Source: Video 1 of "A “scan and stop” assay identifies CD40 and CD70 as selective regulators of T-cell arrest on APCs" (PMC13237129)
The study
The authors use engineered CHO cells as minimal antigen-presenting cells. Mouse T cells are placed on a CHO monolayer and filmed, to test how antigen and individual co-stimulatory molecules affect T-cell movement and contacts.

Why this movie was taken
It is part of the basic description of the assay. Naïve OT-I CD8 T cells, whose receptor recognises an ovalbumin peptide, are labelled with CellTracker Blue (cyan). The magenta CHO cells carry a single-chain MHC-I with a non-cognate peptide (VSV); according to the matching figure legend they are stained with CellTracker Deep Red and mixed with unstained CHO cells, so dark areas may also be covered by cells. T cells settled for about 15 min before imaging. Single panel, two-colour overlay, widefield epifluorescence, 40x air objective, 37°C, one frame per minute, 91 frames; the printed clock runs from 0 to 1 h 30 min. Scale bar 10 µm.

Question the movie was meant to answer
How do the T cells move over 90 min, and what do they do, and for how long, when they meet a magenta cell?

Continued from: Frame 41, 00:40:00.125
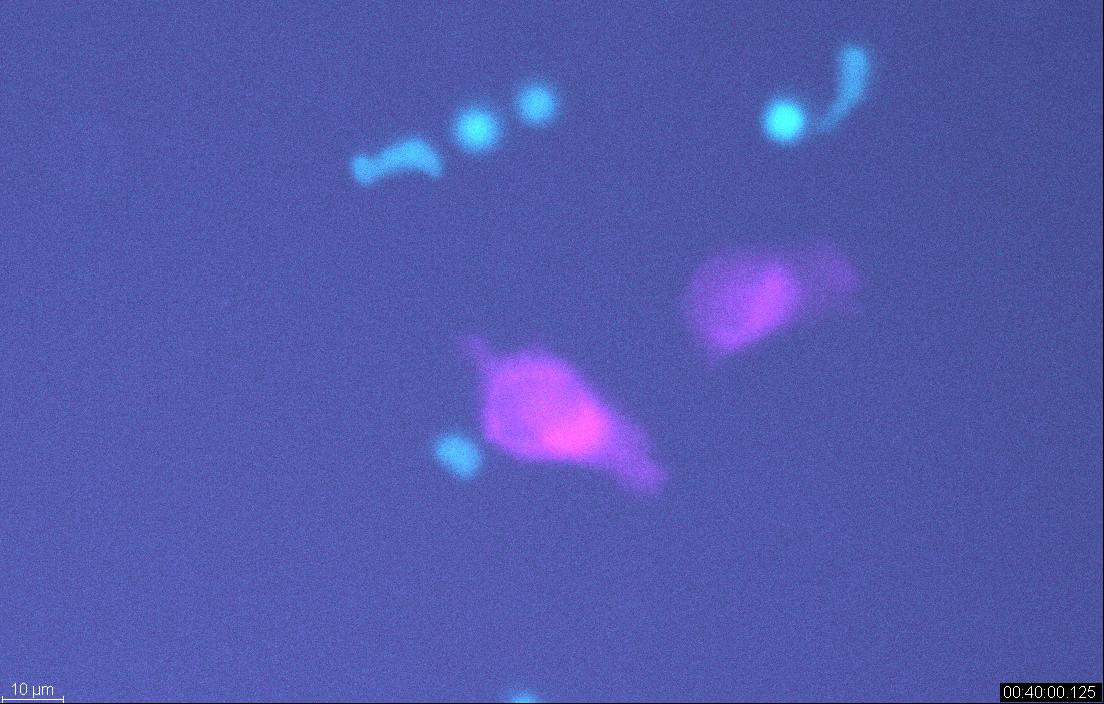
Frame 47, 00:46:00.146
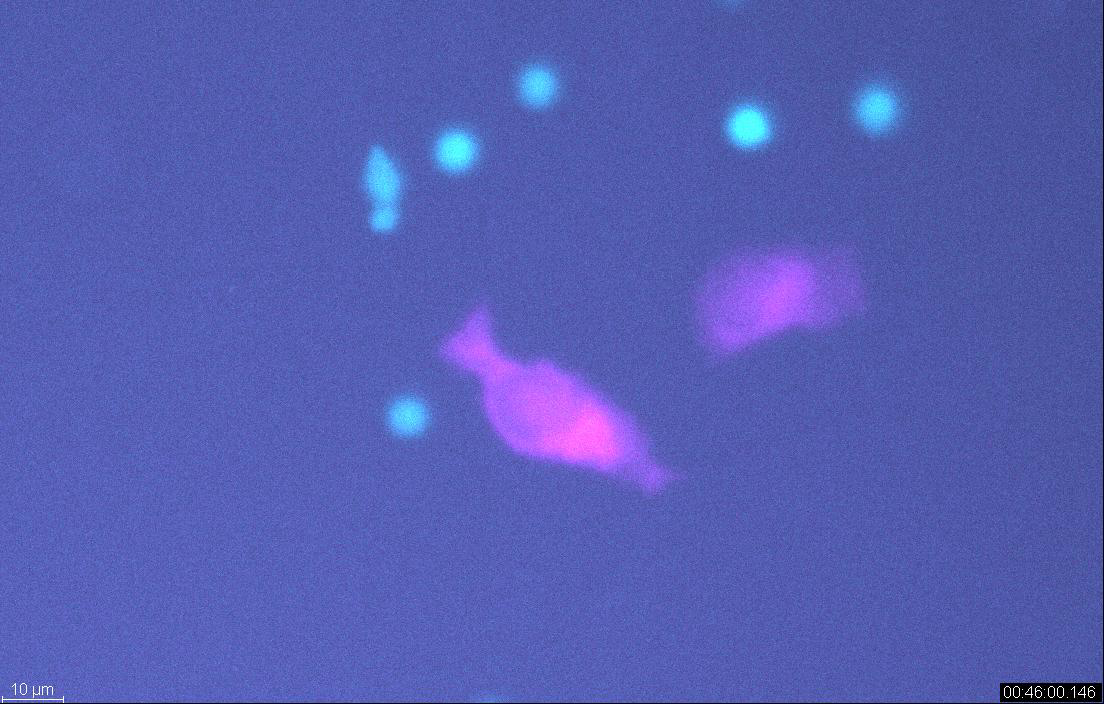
The OT-I cell that had probed the elongated VSV-bearing CHO cell now disengages fully. It is still within about 1–2 µm at 41 min, so the contact may have lasted slightly longer than I noted, but it then backs off with small irregular bulges and is a round cell about 7 µm away by 46 min. It retreats even though it stayed close enough to re-engage, which fits weak adhesion without a receptor-driven stop.

The once-notched T cell's renewed polarity also proves short-lived. From a comma it bends into three lobes, restretches to about 16 µm along a different axis by 43 min and is round by 46 min, for a net shift of only about 6 µm. Repeated fronts probably formed without one becoming dominant.

The main crawler extends a fine tip toward its round neighbour, withdraws it into a teardrop by 44 min, then re-extends nearly at right angles.

Meanwhile the elongated CHO cell grows a spike into a forked lobe with no labelled T cell touching that spike, probably its own actin-driven protrusion.

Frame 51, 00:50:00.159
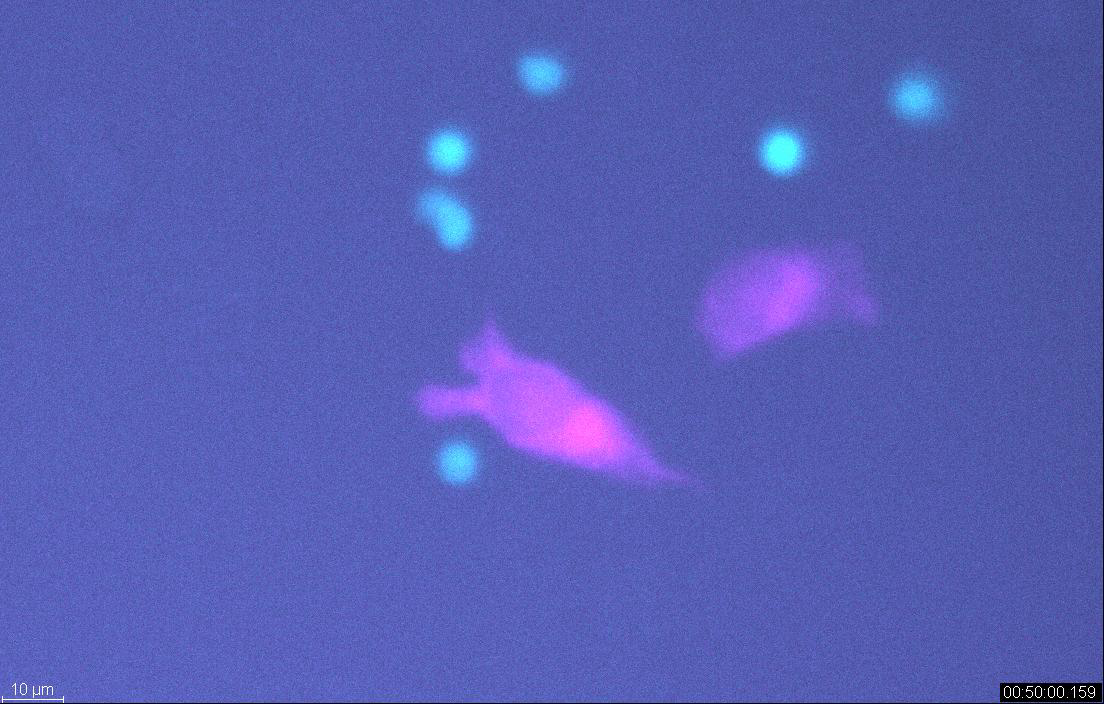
The naïve OT-I cells keep probing without committing, and this time the only clear contact is between T cells. The main crawler slides along its round neighbour from 47 to 49 min, shortens from a knobbed rod into a compact bean and is just clear by 50 min, about 12 µm from its start. The neighbour shifts only 1–2 µm, so shared drift cannot explain this; front protrusion with rear contraction can. A faint lobe on the crawler's upper side could be a new protrusion or a retracting rear.

The T cell that had left the elongated CHO cell comes back, travelling about 11 µm while nearly round. The CHO cell meanwhile grows a spike that is first faint at 49 min and reaches roughly 10 µm by 50 min as the older fork shrinks. The T cell passes within about 1–2 µm of this spike at 49 min, close enough that a momentary touch cannot be excluded, and moves on below it. The new process is probably the CHO cell's own actin-driven protrusion; one near miss cannot show a response to the T cell.

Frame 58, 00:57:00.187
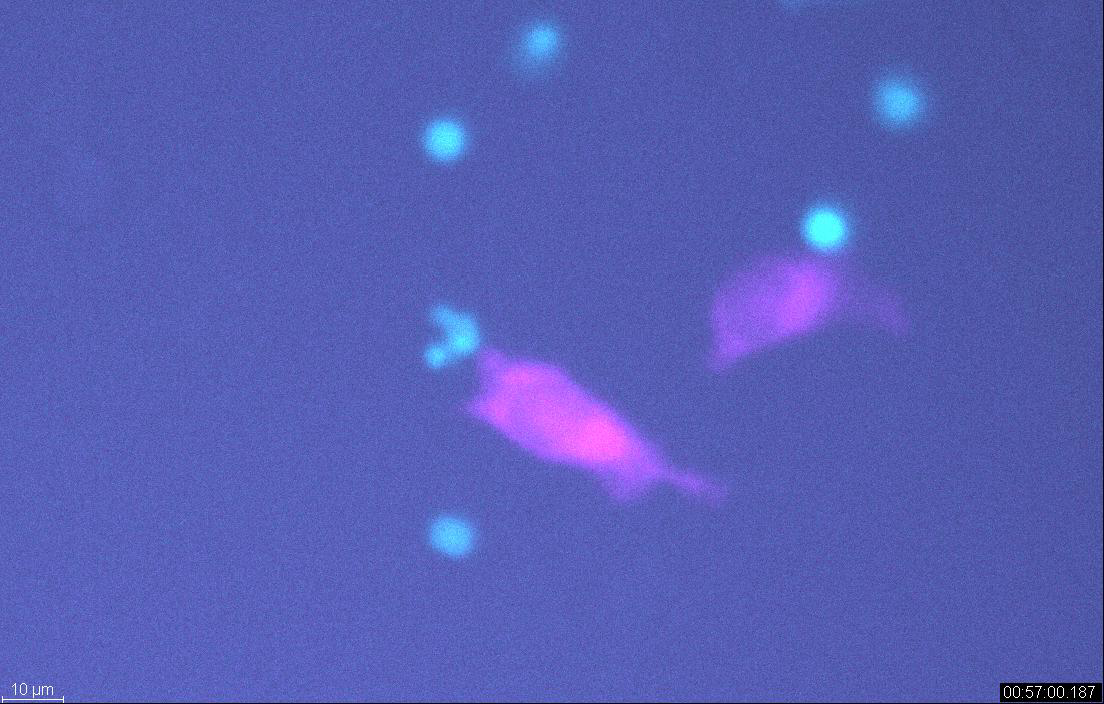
The main crawler now meets the elongated VSV-bearing CHO cell, its first contact with a labelled cell that I can score, and it probes without settling. It leaves its round neighbour, becomes three-lobed at 52 min and covers about 10 µm by 54 min. It then stretches to roughly 14 µm along the CHO cell's forked end, its leading knob reaching the lower prong at 55–56 min. By 57 min that arm has been withdrawn, and the cell is again three-lobed beside the upper prong. This fits competing actin-driven protrusions and rear contraction without a stop signal, though the contact is only minutes old.

The CHO cell's long process shortens by about 5 µm between 52 and 54 min, before visible contact, so the T cell need not have caused it.

The T cell below moves about 12 µm away, becoming rod-shaped at 56 min and compact again by 57 min. The brightest round T cell reaches the smaller CHO cell's margin by about 55–56 min but stays unspread, suggesting loose adhesion or passive lodging.

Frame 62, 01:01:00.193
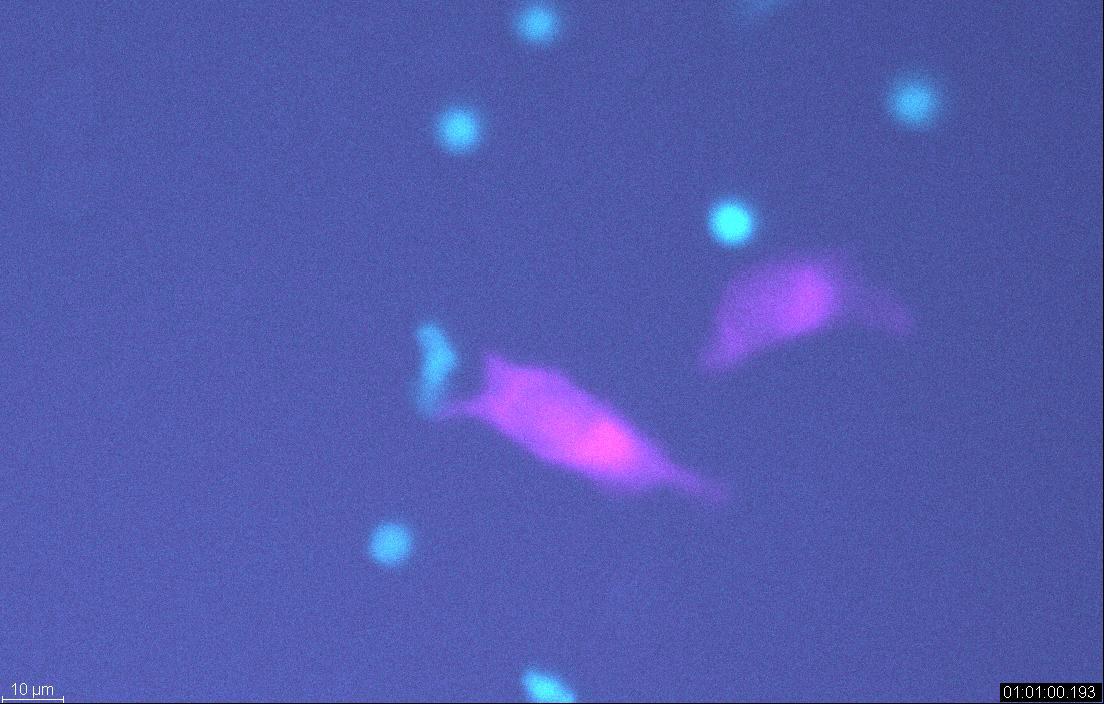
The main crawler stays near the forked end of the VSV-bearing CHO cell, probing it in short bouts without spreading into a stable contact. Its arms resolve into a thin extension pointing away at 58 min, when the cell is about 3–4 µm clear of the CHO margin. It contracts into a compact bean whose end is back at the upper prong by 59 min, probably by myosin-driven retraction. It points into the fork by 60 min, just short of the margin, then restretches to about 15 µm across it at 61 min, its dimmer lower end meeting the lower prong. Over about 6 min it has therefore touched, released and touched again, with no clear stop signal.

The prong has lengthened by about 4 µm, mostly since 59 min. The T cell could be pulling it, but this CHO cell extends processes without T cells, and its opposite lobe retracts meanwhile.

The brightest T cell has left the smaller CHO cell by 58 min, after only 2–3 min, and ends about 15 µm along, still round. It and the lower T cell head the same way, then both reverse in the last minute, consistent with flow, though other round cells barely follow. An elongated T cell enters at the lower edge.

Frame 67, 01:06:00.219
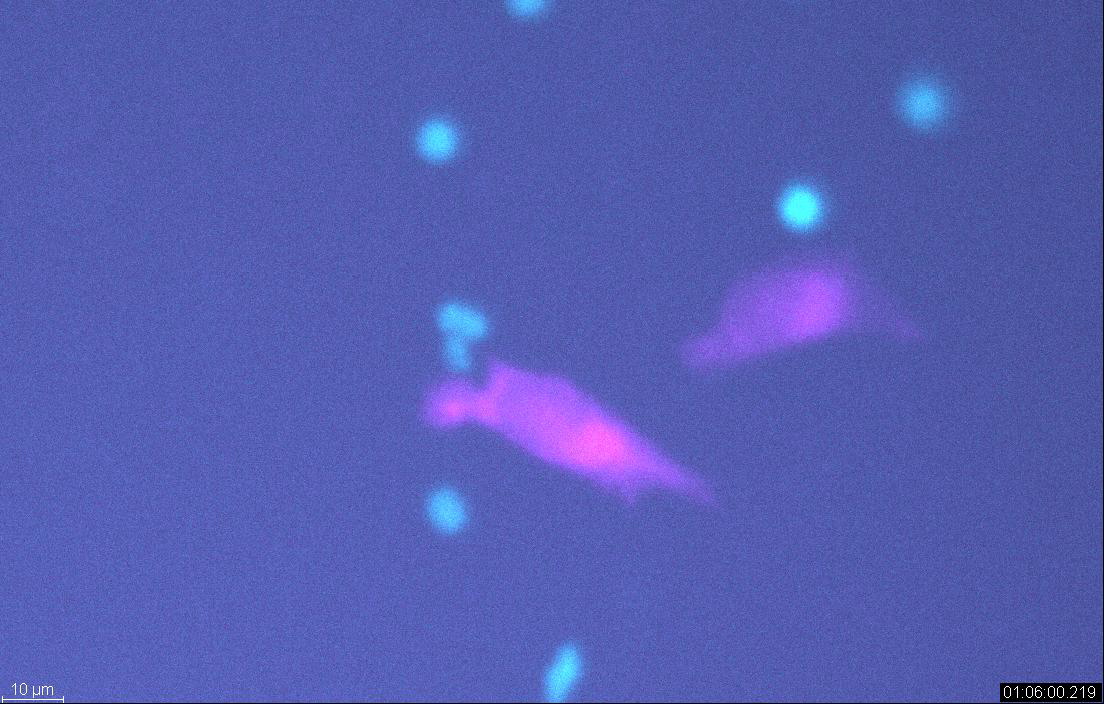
The main crawler keeps probing the forked end of the VSV-bearing CHO cell, now for about 11 min with interruptions and no stop signal. It leaves the lower prong and pushes a dim end into the fork at 62 min, then draws it back to the tip of the upper prong by 63 min. It contracts clear as a bean at 64 min, touches again at 65 min, and is three-lobed and just off the margin by 66 min, fitting weak adhesion and competing fronts.

The lower prong swells into a broad lobe after the T cell leaves it, weakening my pulling idea and favouring the CHO cell's own protrusion.

The T cell below travels about 10 µm, trailing a tail opposite its heading at 63 min before rounding, so it probably crawls rather than only drifting as I suggested. The brightest cell goes about 11 µm the same way, nearly brushing the smaller CHO cell at 65 min but staying round. Two round cells above shift 2–4 µm the opposite way, so uniform flow is insufficient.

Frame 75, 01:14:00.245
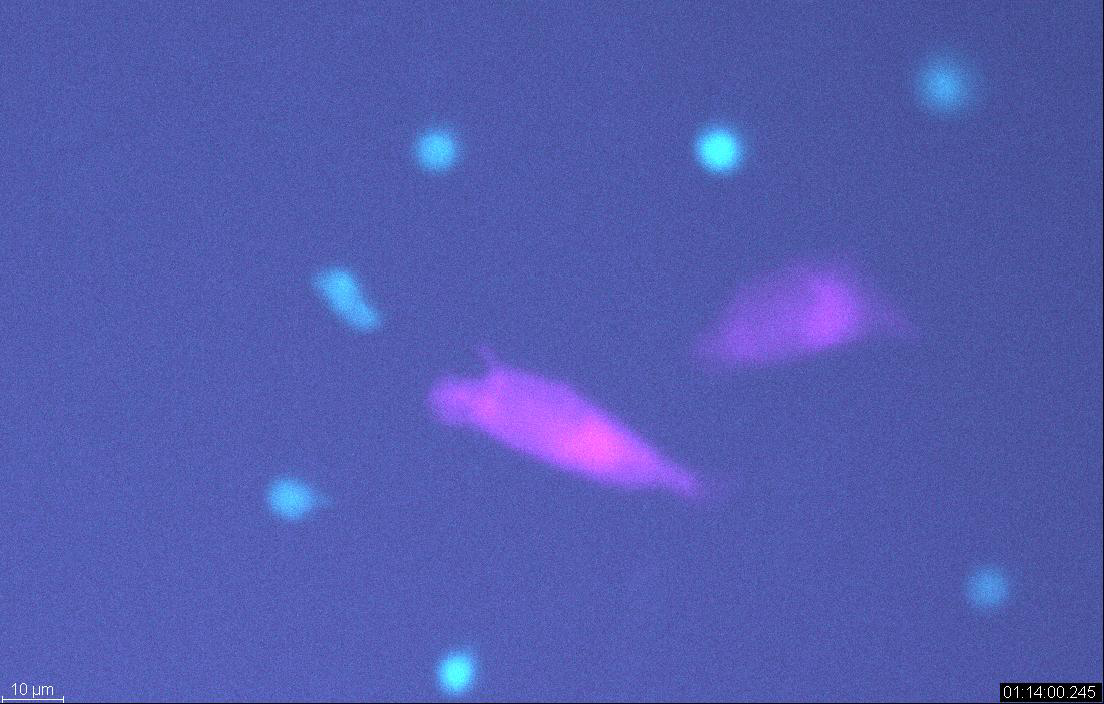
The main crawler finally gives up the VSV-bearing CHO cell, ending about 11–12 min of interrupted probing with no durable arrest. By 67 min it has drawn its lower arm up, about 4 µm clear. It straightens into a rod and stretches to about 15 µm with a narrow neck by 70–71 min. It then hooks and shortens, ending about 19 µm from its start. This fits one actin-driven front winning over competing lobes, with rear contraction following, and weak adhesion without cognate recognition.

The lower T cell travels about 25 µm, fastest at 70–73 min, and at 74 min a fine tail trails its heading, supporting active crawling. The brightest round cell, the lower-edge cell and a newcomer shift about 16–17 µm broadly the same way, so flow may contribute. The upper round cell barely moves, perhaps because it is better anchored.

The CHO cell retracts its lower lobe and grows a thin spike at 73–74 min, after the crawler has left, again suggesting its own protrusive activity.

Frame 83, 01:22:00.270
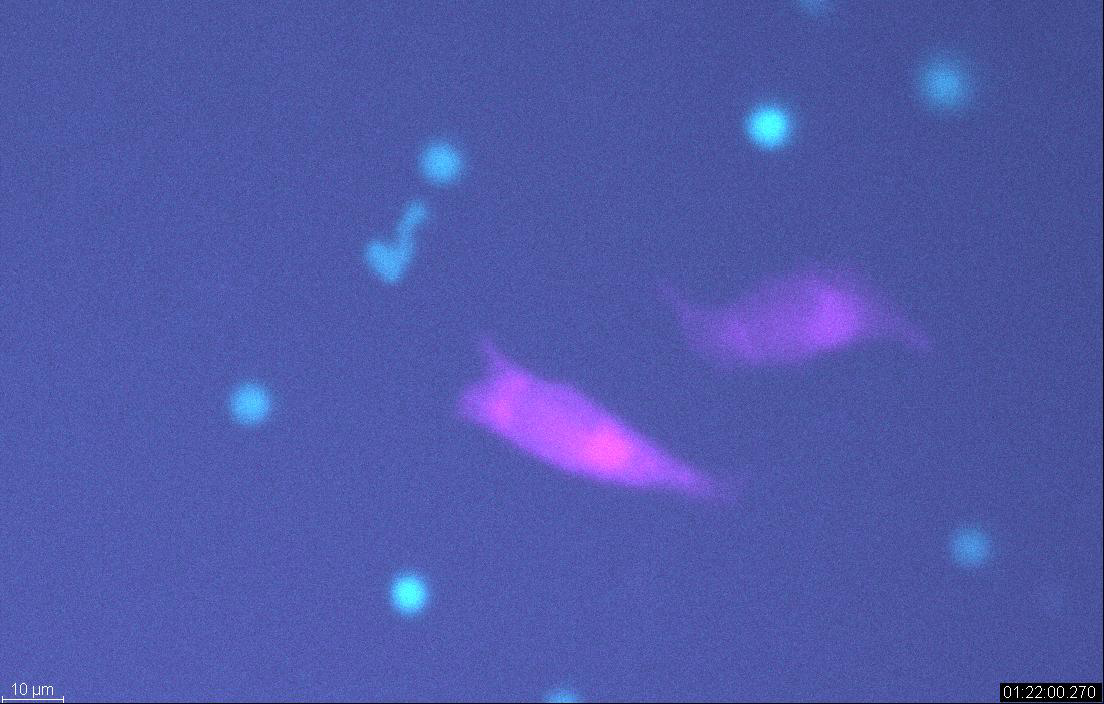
The naïve OT-I cells move on without touching a labelled CHO cell, so nothing suggests the earlier encounters left lasting attraction. From 75 to 79 min the main crawler remodels nearly in place, turning from wedge to hook to three-pronged form, as if several actin-driven fronts were competing. One direction then prevails: its body moves about 9 µm by 82 min, while a narrow arm reaches within about 2–3 µm of a nearly stationary round T cell.

The T cell at the lower edge bends at 77 min, is round at 78, rod-shaped at 79 and round again by 81 min, for a net 15 µm, mostly in a jump of about 8 µm as it stretches. The tailed cell loses its tail by 75 min, turns and travels about 17 µm while round, almost parallel to the first. One reshapes and the other stays round, so polarity alone does not account for their travel, and shared flow may carry both, though two round neighbours barely move and are probably better anchored.

The elongated CHO cell withdraws its blunt end about 5 µm, and the smaller one extends thin processes, both without visible T-cell contact.

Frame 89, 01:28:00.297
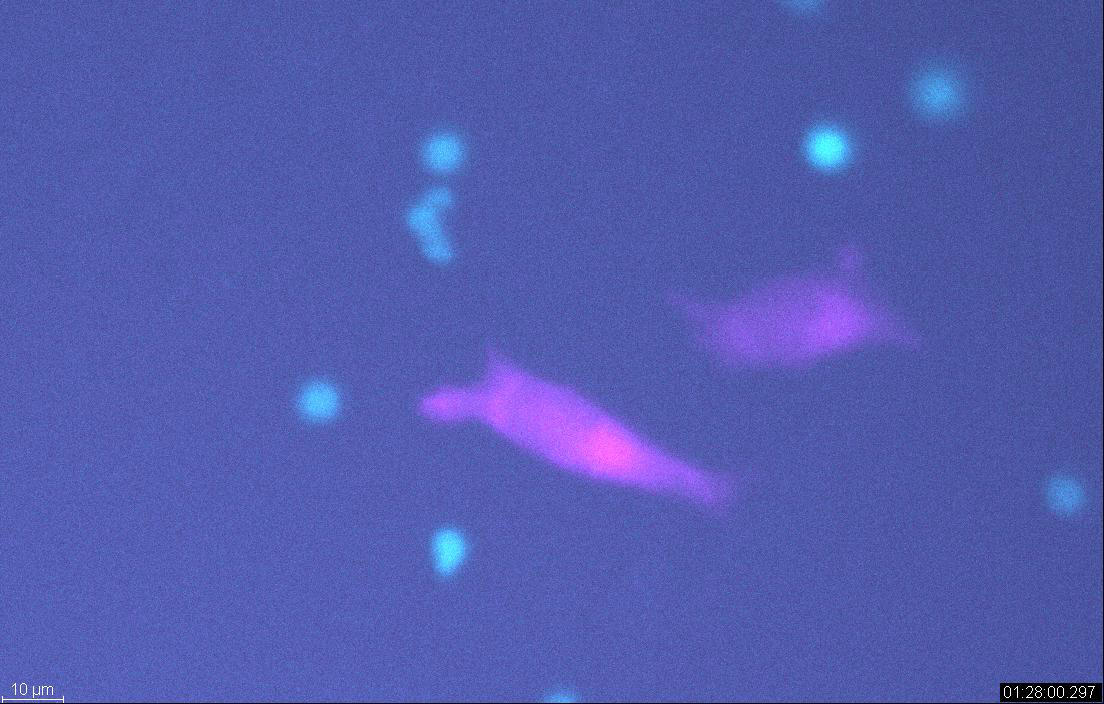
The naïve OT-I cells keep cycling between compact and polarised forms, and none touches a labelled VSV-bearing CHO cell. The main crawler withdraws its arm and compacts by 83–84 min, re-extends beside its round T-cell neighbour at 85–86 min, then bends into a crescent. It advances only about 6 µm, so its protrusion and contraction remain poorly converted into travel.

The bright T cell below the elongated CHO cell abandons its round form at 84 min. It sends out a side extension, becomes a 10 µm rod, swings its axis and contracts into a teardrop tapering away from its heading, about 9 µm on. This fits actin-driven crawling with rear contraction. Three T cells that stay round travel roughly 10–17 µm toward the same side, so flow may contribute, though others barely move.

The elongated CHO cell swells and thins one spike, then extends its blunt end about 6–7 µm from 86 min. The nearest T cell ahead is still over 10 µm away, so this is probably the CHO cell's own protrusion.

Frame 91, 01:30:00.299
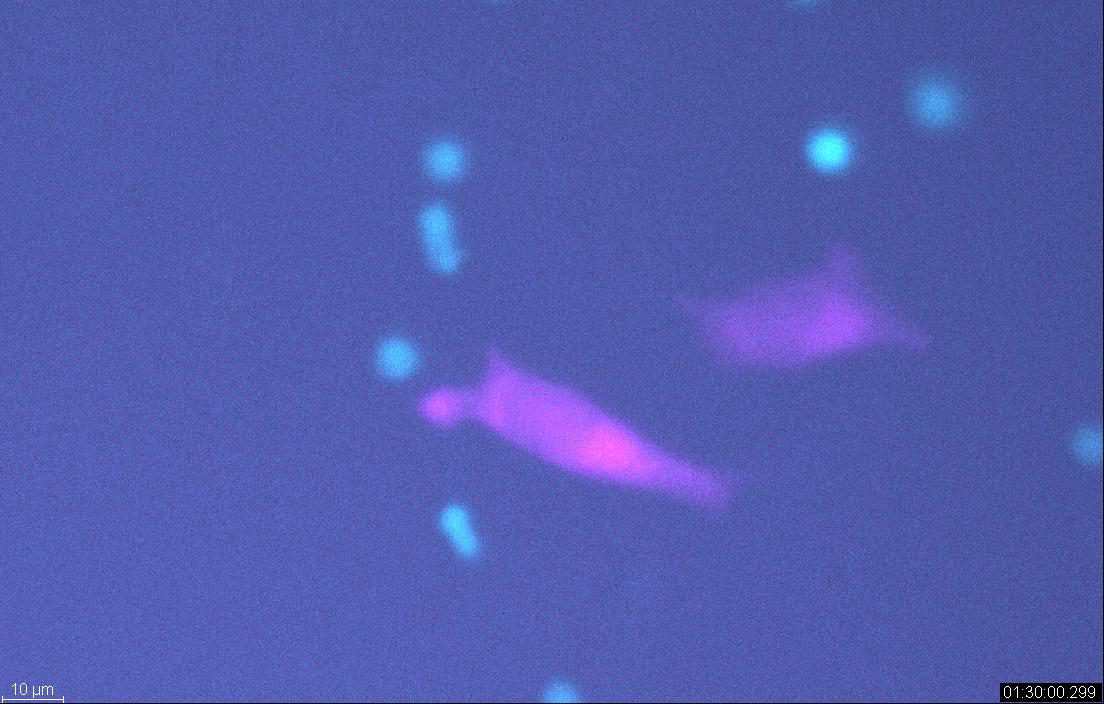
The movie ends with the naïve OT-I cells still searching. One round T cell travels about 15 µm in two steps of 7–8 µm and stops recording about 4 µm short of the elongated CHO cell's blunt end, so its encounter, if any, goes unseen. It stays round, and a dimmer distant T cell moves about 9 µm on a similar heading, so flow may contribute, although the bright round cell above the smaller CHO cell barely moves.

The main crawler reaches up to its round neighbour at 89 min, then withdraws that arm and becomes a 12 µm rod about 3 µm clear, fitting brief protrusion followed by contraction. The lower T cell also restretches, from teardrop to 9 µm rod, while advancing about 4 µm.

The CHO cell's blunt end rounds into a necked knob without T-cell contact. Across 90 min, scorable contacts lasted roughly 2–15 min, some intermittent. All were made at the CHO margin and all were released, consistent with weak adhesion without cognate recognition.

